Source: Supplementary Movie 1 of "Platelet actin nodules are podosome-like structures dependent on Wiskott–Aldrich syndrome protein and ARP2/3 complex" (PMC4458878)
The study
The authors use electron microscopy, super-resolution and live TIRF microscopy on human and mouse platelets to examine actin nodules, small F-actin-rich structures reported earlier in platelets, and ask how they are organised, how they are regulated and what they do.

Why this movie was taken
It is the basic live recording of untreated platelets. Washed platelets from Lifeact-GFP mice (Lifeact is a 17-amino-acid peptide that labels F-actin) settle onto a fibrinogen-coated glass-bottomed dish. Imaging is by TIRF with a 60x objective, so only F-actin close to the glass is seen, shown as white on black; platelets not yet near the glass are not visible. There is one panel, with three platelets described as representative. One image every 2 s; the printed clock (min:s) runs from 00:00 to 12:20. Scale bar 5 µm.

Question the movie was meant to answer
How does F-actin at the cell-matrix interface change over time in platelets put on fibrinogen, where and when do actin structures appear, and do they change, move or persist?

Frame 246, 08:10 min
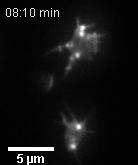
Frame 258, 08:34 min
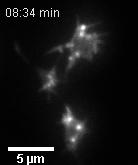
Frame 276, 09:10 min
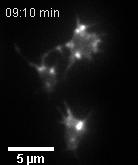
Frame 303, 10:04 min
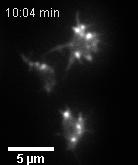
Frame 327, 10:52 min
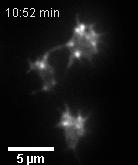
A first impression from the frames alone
The distal part of a filopodium becomes visible before its link to the cell, then the actin-rich body joins it. Seen: by 08:26 a faint curved F-actin line lies a few micrometres from the third platelet's body with a dark gap between them. It stays in nearly the same place at 08:34 and 08:48. By 09:08 it runs into a new focus at the near edge of the body, and the platelet's brightest actin has shifted to that edge. From 09:30 to 10:04 the shaft becomes beaded and jagged and shortens. Inference: the filopodium may have anchored first by its distal part, with the proximal shaft arched above the evanescent field, and then zippered down to the glass while a nodule formed at the junction. If so, the platelet throws an anchor ahead and builds its adhesive base toward it. A thread or fragment from another platelet, captured later, is the main alternative.

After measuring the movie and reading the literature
Platelet's outlying actin strand later joins its body
In one event, a thin actin strand lit up on the glass 2-3 µm from a just-landed mouse platelet, stayed put for about 45 s, and then became joined to it by signal spreading from the cell outward; it is probably, but not provably, the platelet's own filopodium with its outer part near the glass first.

This is one event, and the tests that would settle whose strand it is, a membrane or epifluorescence image and an adhesion label, do not exist for this cell. The one available test, a search for a faint link across the gap, did not find one.

What is seen is clear. A mouse platelet reaches the glass at about 08:06 and six seconds later a thin actin line lights up 2-3 µm to its upper left. The reader saw this correctly, though it starts at frame 247. It is well above noise, its outer part does not drift, and it is visible, without comment, in the paper's own Fig. 6a.

The line lights up at an internal point and extends both ways in ten seconds, more than brightening alone would give. It then stalls. Growth from the cell edge would be one-way; a bent rod lowering into the thin TIRF layer fits. So the likeliest account is a filopodium of the landing platelet with its base still raised, at about 60%. A loose strand would look similar. Direction is a weak guide: the line misses this platelet's corner by about 0.5 µm and a neighbour's filopodium tip by about 0.8 µm.

The second half of the reader's account needs changing. The gap does not close by inward zippering. The middle dims, the body spreads, and at 09:00 the gap fills within seconds. Signal then moves outward at 0.06-0.08 µm/s while the far end retracts. The focus at the junction was already brightening, so nothing shows that an anchor caused a nodule, and the brightest actin moved there about 20 s after joining. The neighbour's filopodium reached that focus just before the gap closed, which may matter.

It does not repeat. Of the other filopodia that could be timed, 4 of 4 in this movie and 3 of 3 in the TIRF/Epi movie lit up base first, and the third movie gave no such case. That speaks against a general way of landing and limits the claim to this cell.

The idea is known. Platelets touch the surface with filopodia ahead of spreading (PMC7281675), and fibroblast filopodia attach near the tip before the cell edge advances (PMC4167701). What remains new is a single platelet actin example, with the outer part visible first and actin then filling from the cell outward.

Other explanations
(a) Separate thread or fragment settled on the glass and captured later, about 20%. For: no link shown, bidirectional appearance, outward fill. Against: appears within 6 s of the landing; no other track in the 371-frame search was more than about 1 µm from a body.
(b) The line is the far end of the first platelet's leftward filopodium, about 10%. For: that tip comes within about 0.6 µm of the line's inner end at 265-268 and reaches the shared focus before the gap closes; the alignment test barely separates the two cells. Against: needs a sharp kink; the final join is at the third platelet's corner.
(c) A new filopodium of the third platelet grew out along or into an existing strand, about 7%. For: body-to-outside signal at 269-284. Against: smooth join, no overlap seen.
(d) Display, focus, splice or drift artefact, about 3%. Against: no frozen frames, fixed outer part, other cells stable, same event in Fig. 6a.

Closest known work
Nearest: PMC7281675 (opened). IRM of human platelets: small attachment spots at first appearance mark where the first filopodia later touch in 18 of 20 platelets (collagen IV); filopodia extend before immobilisation; on fibrinogen whole filopodia attach and detach. Same: filopodial contact ahead of spreading. Differs: no actin label; in the parts read, no single filopodium followed from an outlying segment to joining.
PMC4167701 (opened): in fibroblasts a filopodium contacts near its tip, the β3-integrin adhesion elongates rearward and the lamellipodium advances along the shaft. Same order of contact then body advance. Differs: cell type, label, minutes not seconds, and the adhesion grows inward whereas actin here fills outward.
PMC4776100 (opened): platelet filopodia reach over holes and make contact points beyond. Differs: patterned substrate; no outlying actin segment in the passages read.
PMC5668372 (not opened, abstract opening): extension-retraction of platelet filopodia on fibrin.
Left as new: one actin example with an outlying segment, then actin filling from the cell outward as the outer end retracts.

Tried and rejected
Inward zippering as the closing step: rejected by fill direction. Nodule caused by the joining: focus was rising first. Link in the gap: inconclusive. Pointing direction as proof of ownership: weak, two cells differ by about 0.3 µm. Brightening alone making the line look longer: rejected. Repeats: 0 in movies 2 and 3, and 0 of 4 other timed filopodia in the main movie; the earlier movie 3 search crashed and was rerun. Two filopodia of the second platelet gave no signal with the chosen paths, so they do not count. Brief track 326-330, checked by a path along it: base first. Frozen frames and drift: rejected.

